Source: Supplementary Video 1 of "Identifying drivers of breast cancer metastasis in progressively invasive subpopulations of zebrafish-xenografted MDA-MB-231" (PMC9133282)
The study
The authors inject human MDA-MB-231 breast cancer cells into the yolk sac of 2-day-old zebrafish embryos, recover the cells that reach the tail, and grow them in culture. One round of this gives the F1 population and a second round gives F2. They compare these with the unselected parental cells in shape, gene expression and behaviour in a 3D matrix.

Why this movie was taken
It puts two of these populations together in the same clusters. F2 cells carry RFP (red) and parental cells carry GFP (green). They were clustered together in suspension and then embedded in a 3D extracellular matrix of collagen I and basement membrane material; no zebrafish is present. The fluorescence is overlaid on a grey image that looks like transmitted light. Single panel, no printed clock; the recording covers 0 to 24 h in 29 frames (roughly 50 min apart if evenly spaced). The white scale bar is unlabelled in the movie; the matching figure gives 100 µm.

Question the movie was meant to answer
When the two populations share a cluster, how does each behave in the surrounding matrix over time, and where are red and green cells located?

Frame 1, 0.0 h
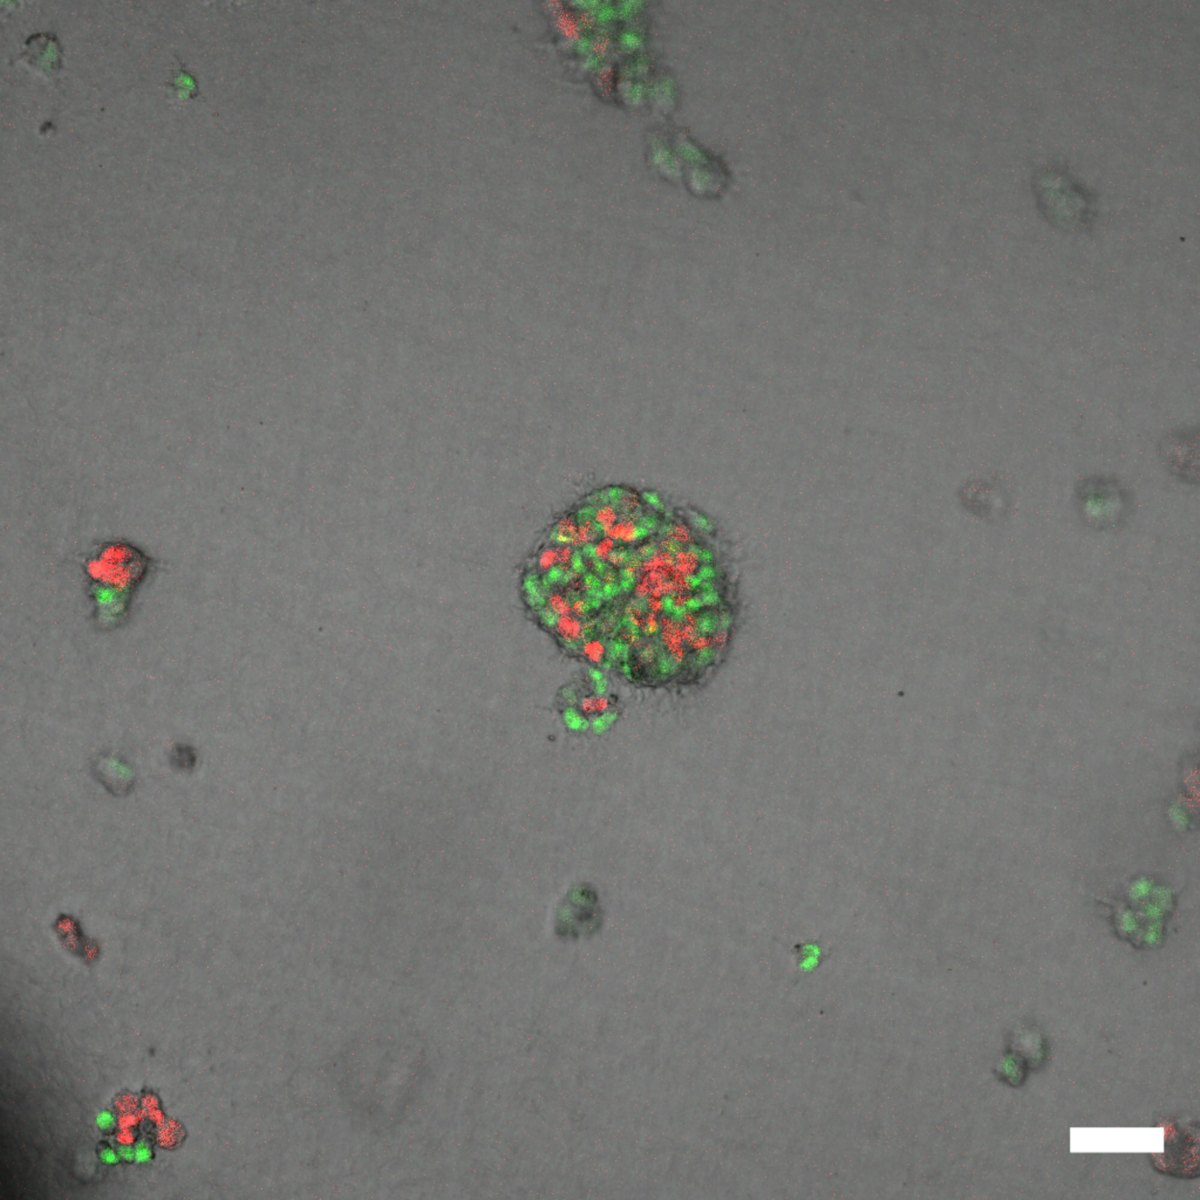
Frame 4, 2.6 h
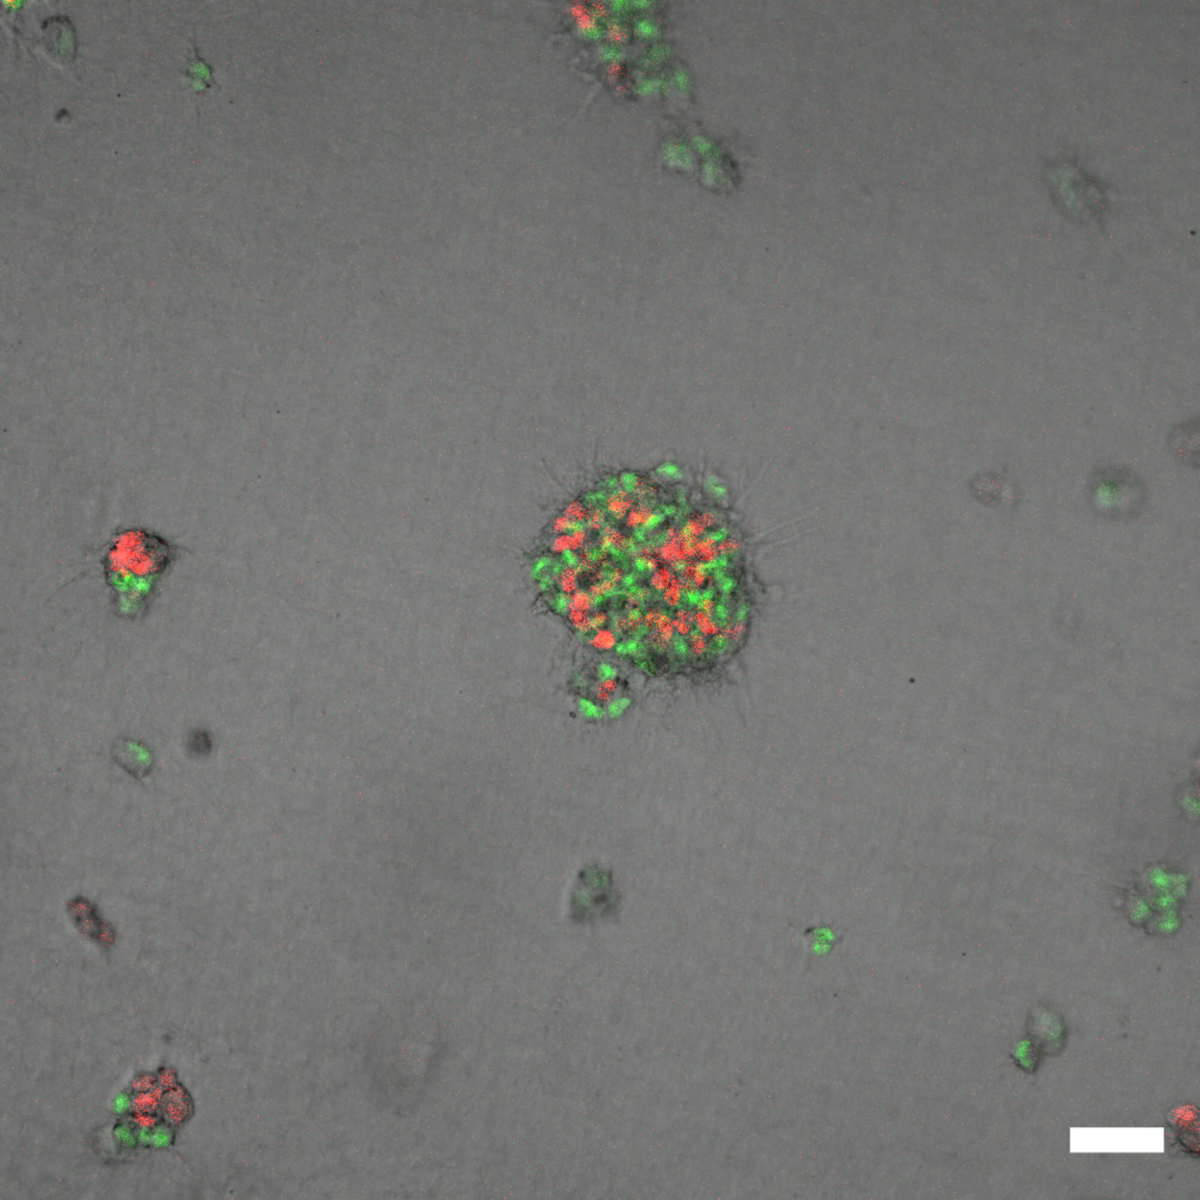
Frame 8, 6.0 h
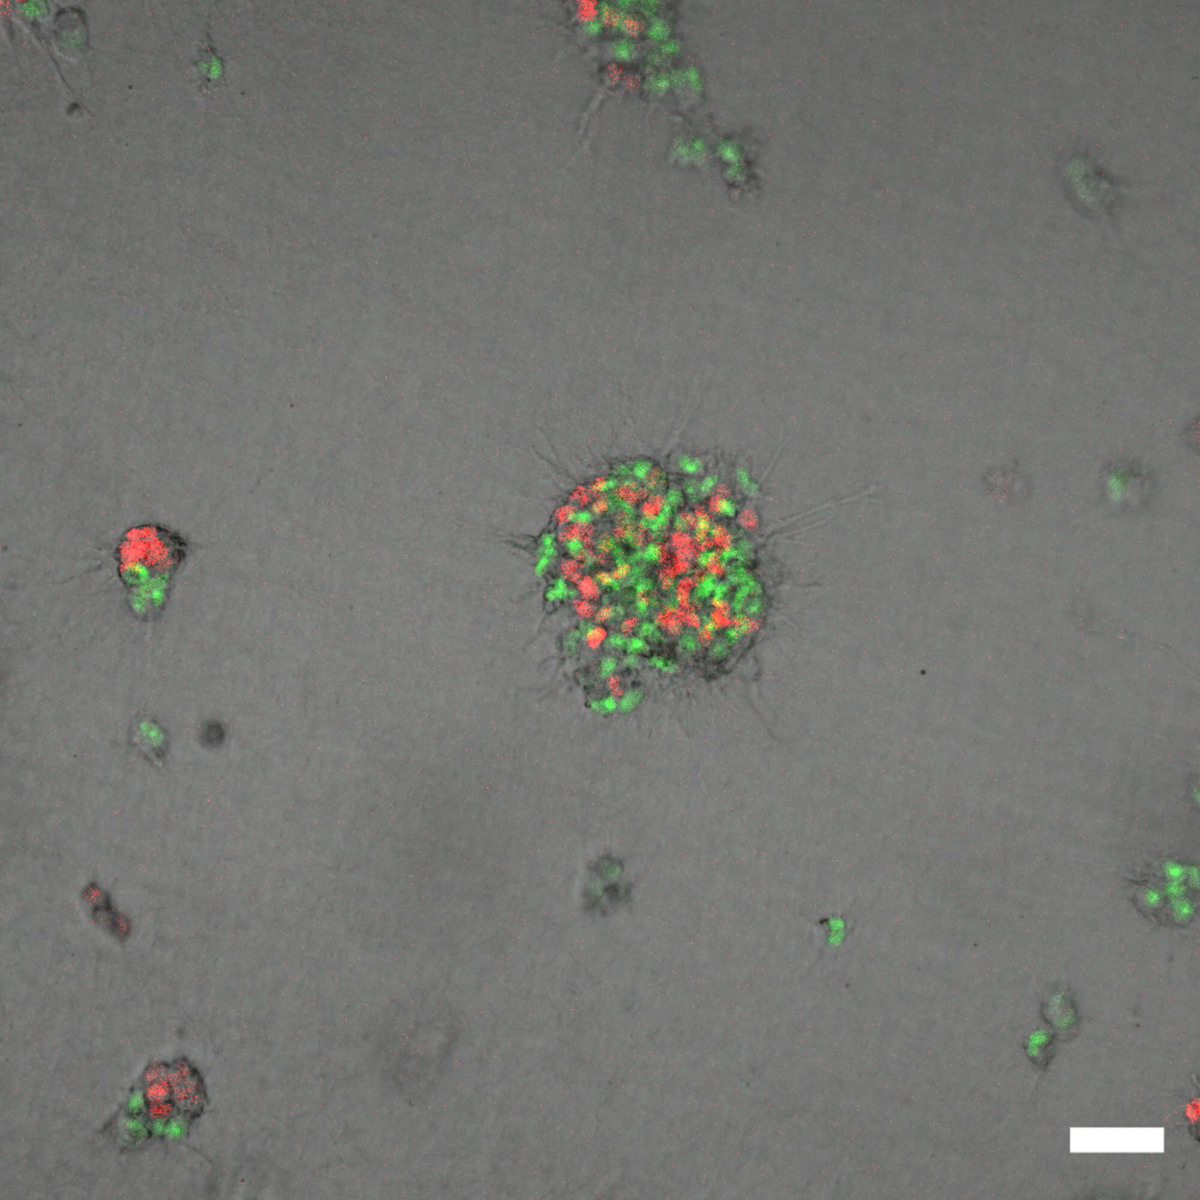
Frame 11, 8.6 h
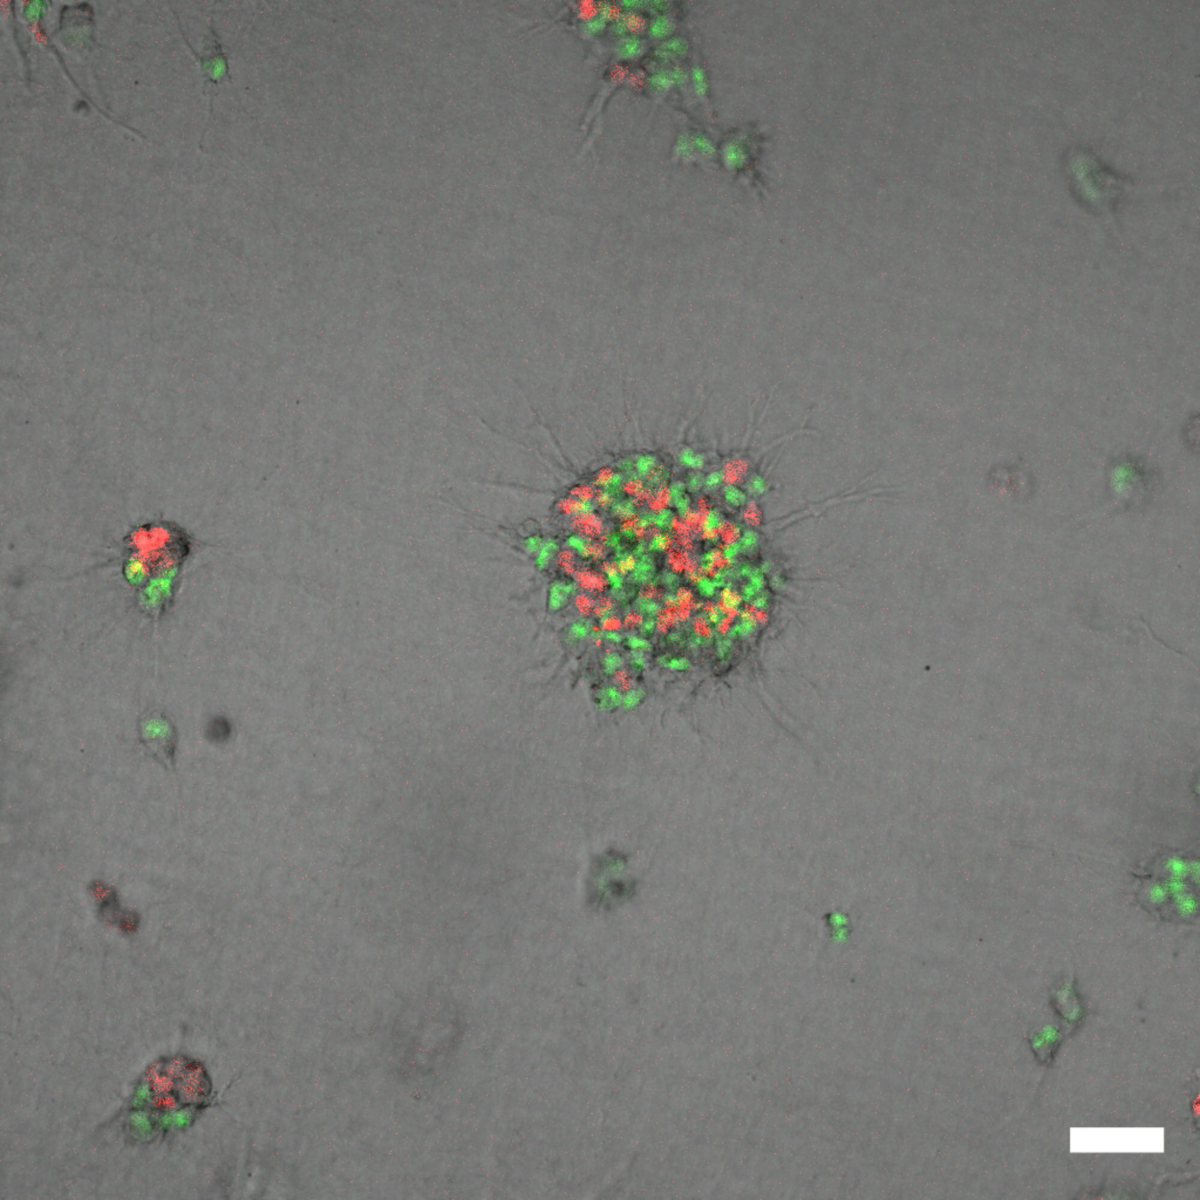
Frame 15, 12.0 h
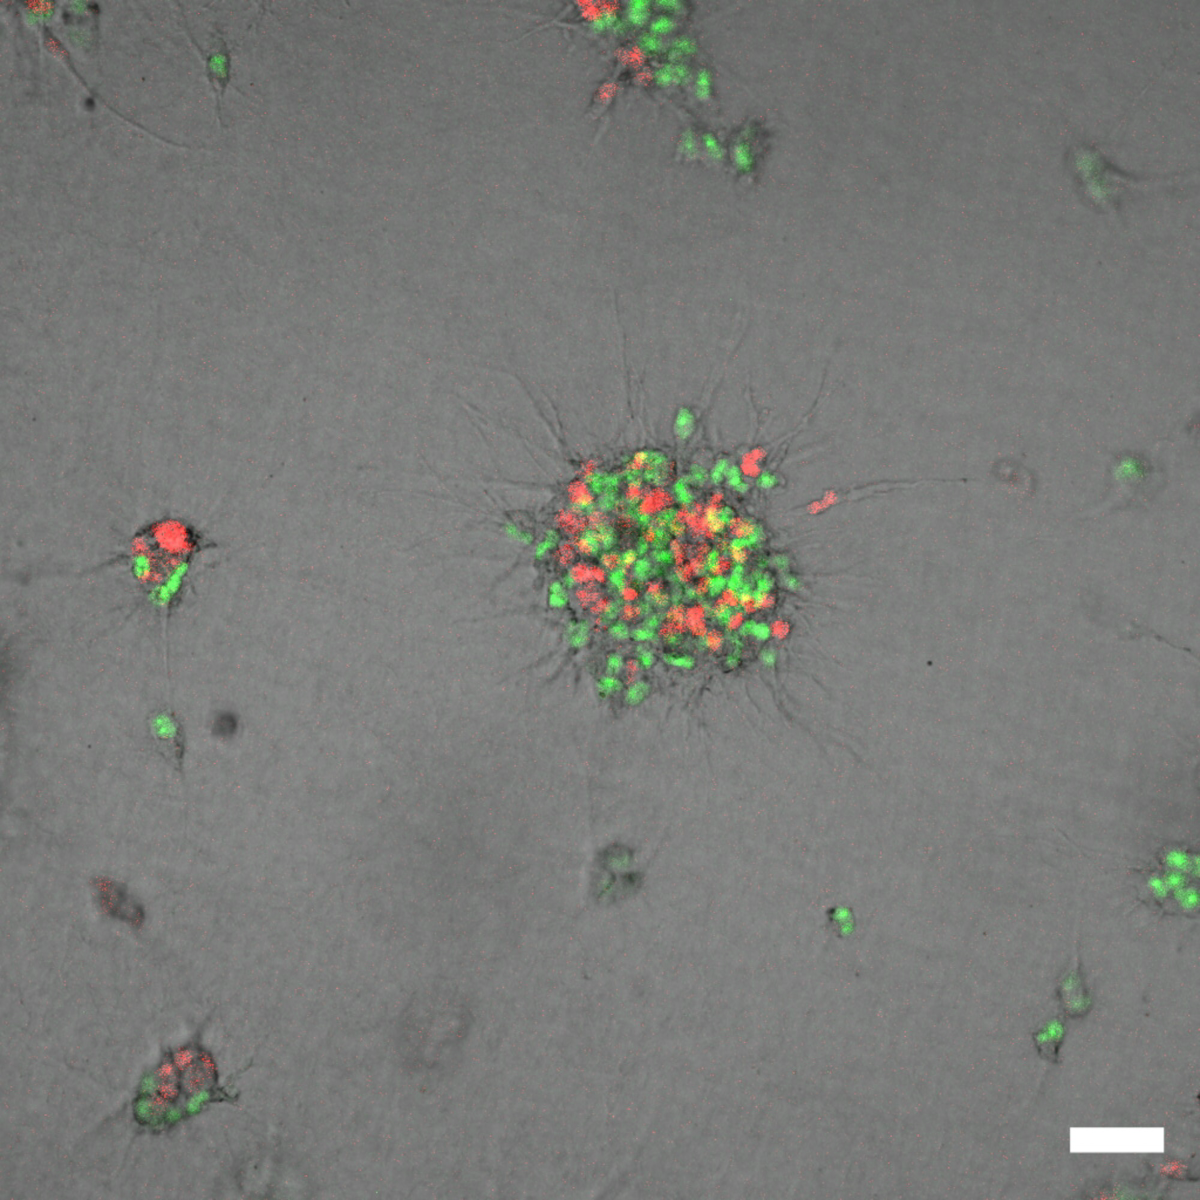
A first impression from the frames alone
The gel may be compacting toward the cell groups, so the shared field displacement is not purely rigid drift. The notes treated the common movement as stage drift. Comparing objects by eye across the contact sheets, those on the F2-parental group's side move roughly 15-18 sheet pixels toward the main cluster, while those on the far side move about 9-11 pixels in the same direction. The two passive objects flanking the cluster seem to approach each other by roughly 20 µm. Objects low in the field also move farther than those near the top. A converging field is what summed actomyosin traction on collagen would produce, and it would bias drift-corrected speeds. The estimates are rough, and no bead field is present.

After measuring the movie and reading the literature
Gel is drawn in toward the cell cluster
While the one large mixed cancer-cell cluster spreads outward, the gel around it moves inward toward it by about 16 micrometres over the recording, on top of an ordinary sideways drift; tumour clusters in collagen are already known to do this.

What is missing comes first. There is no cell-free gel, no bead field and no myosin inhibitor, and the paper has no second movie. The motion can be measured; its cause cannot be tested.

Tumour cells in collagen can grip fibres and reel them in, and the first reader suspected this from two passive objects on either side of the cluster. They do close up: 722 px apart at the start, 700 px at the end, about 24 µm. Most of that comes from the left-hand object; the right-hand speck barely nears the cluster core.

The gel's own texture can be followed. At least one axis is compressed in 27 of 28 intervals, and rigid motion leaves 15.9 px unexplained, whereas a planted translation is recovered with no strain. Fluorescent objects alone also converge, less so (-2.2%) once a failed track is dropped.

The shape of the field points to the cluster. Planted shrinkage gives inward motion rising with distance; the real gel moves 14 to 16 px at every ring from about 190 to 590 px. In 6 of 9 blind scans the strongest convergence lies within 40 px of the cluster core; one late scan is far off. Area loss is greatest just outside the cluster, while the cluster itself widens. The field is uneven: all 8 sectors are inward but the lower right hardly moves, and an affine field fits better than a point sink. Some whole-gel setting may be mixed in, especially early, as half of the motion is over by frame 5.

The plural 'cell groups' goes too far. Only 1 of 9 small groups, the F2-rich left clump, beats empty gel in both periods.

Traction by the cells is the likely cause by analogy. MDA-MB-231 spheroids are the strongest collagen pullers of the lines compared, the same bright-field measurement is an established force assay, and inhibitors block pulling before invasion in fibrosarcoma. Surface tension and gel flow remain open. The source text passages, Figs 1 and 4 and the supplement do not report matrix displacement.

Consequence: one global drift correction leaves a position error of about 15 px (16 µm) over the movie. It does not threaten the claim that F2 cells lead, and I could not measure its effect on escaping cells. Hourly rates are unsafe because the figure and movie clocks disagree.

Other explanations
1. Rigid drift alone: rejected; residual 15.9 px against recovery of a planted translation to 0.1 px. Probability <0.01. Drift coexists (about -37, +44 px).
2. Uniform optical or thermal scaling, focus: planted scaling has a rising profile, the data do not. Fluorescence alone also converges: -1.5, -2.3, -3.0% at frames 5, 15, 29 from 10 objects. One track (RTg) failed; without it, 9 objects give -0.9, -1.5, -2.2%, same sign but smaller. These are cells that can move themselves, so this is supporting evidence only. As main cause 0.02.
3. Setting, settling or edge shrinkage of the whole gel: explains the early fast phase and possibly the affine, lopsided part (dark lower-left corner in frame 1 only); does not explain the centring on the cluster. As main cause 0.08; as contributor 0.4.
4. Elastocapillary or poroelastic pulling by the cluster: not separable here; reported with an expanding spheroid in PMC11069407. As dominant mechanism 0.2.
5. Windows catching protrusions: affects r<190 px and, late, the 190-270 px ring; outer rings and the two passive objects are free of it.

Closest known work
Nearest: PMC11078555 (opened passages): MDA-MB-231 spheroids; bright-field PIV shows collagen moving toward spheroids, most in this line. Same line, effect and method; differs in spheroids placed on 1.5 g/l collagen, no mixed populations.
PMC7192581 (opened passages): spheroids in 3D collagen, radial inward fields after mean-drift subtraction; other tumour cells.
PMC4791242 (opened passages): HT1080 spheroids pull beads about 68 µm in 7 h before invasion, 6 µm with Y-27632 or blebbistatin; supplies the control missing here.
PMC13768457 (opened passages): MDA-MB-231 in BME/collagen; methods track matrix landmarks moving centripetally.
PMC11069407 (opened passages): gel contracts inward while the spheroid expands.
PMC11244807 (opened passages): densified tethers between contracting groups.
Left as new: nothing in kind; only that it happens in a mixed parental plus zebrafish-selected F2 cluster.

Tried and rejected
Two further specks: one left the frame, one merged with the cluster; late tracks discarded. Using the coloured-area centroid instead of the gel-tracked core, the dark body does not approach (about 468 to 469 px) while the speck does (295 to 280; arithmetic on); that centroid shifts as cells spread, so the core is used, but which side approaches depends on this choice. The separation of the two objects does not. Sink-plus-scale fits were degenerate; no decay exponent claimed. Escaping red cells: one track jumped and two span 2-3 frames, so no speed bias is claimed for them. Positive strips at the edges of divergence maps are fill artefacts. Blue lanes between groups in those maps were not tested and are not claimed.

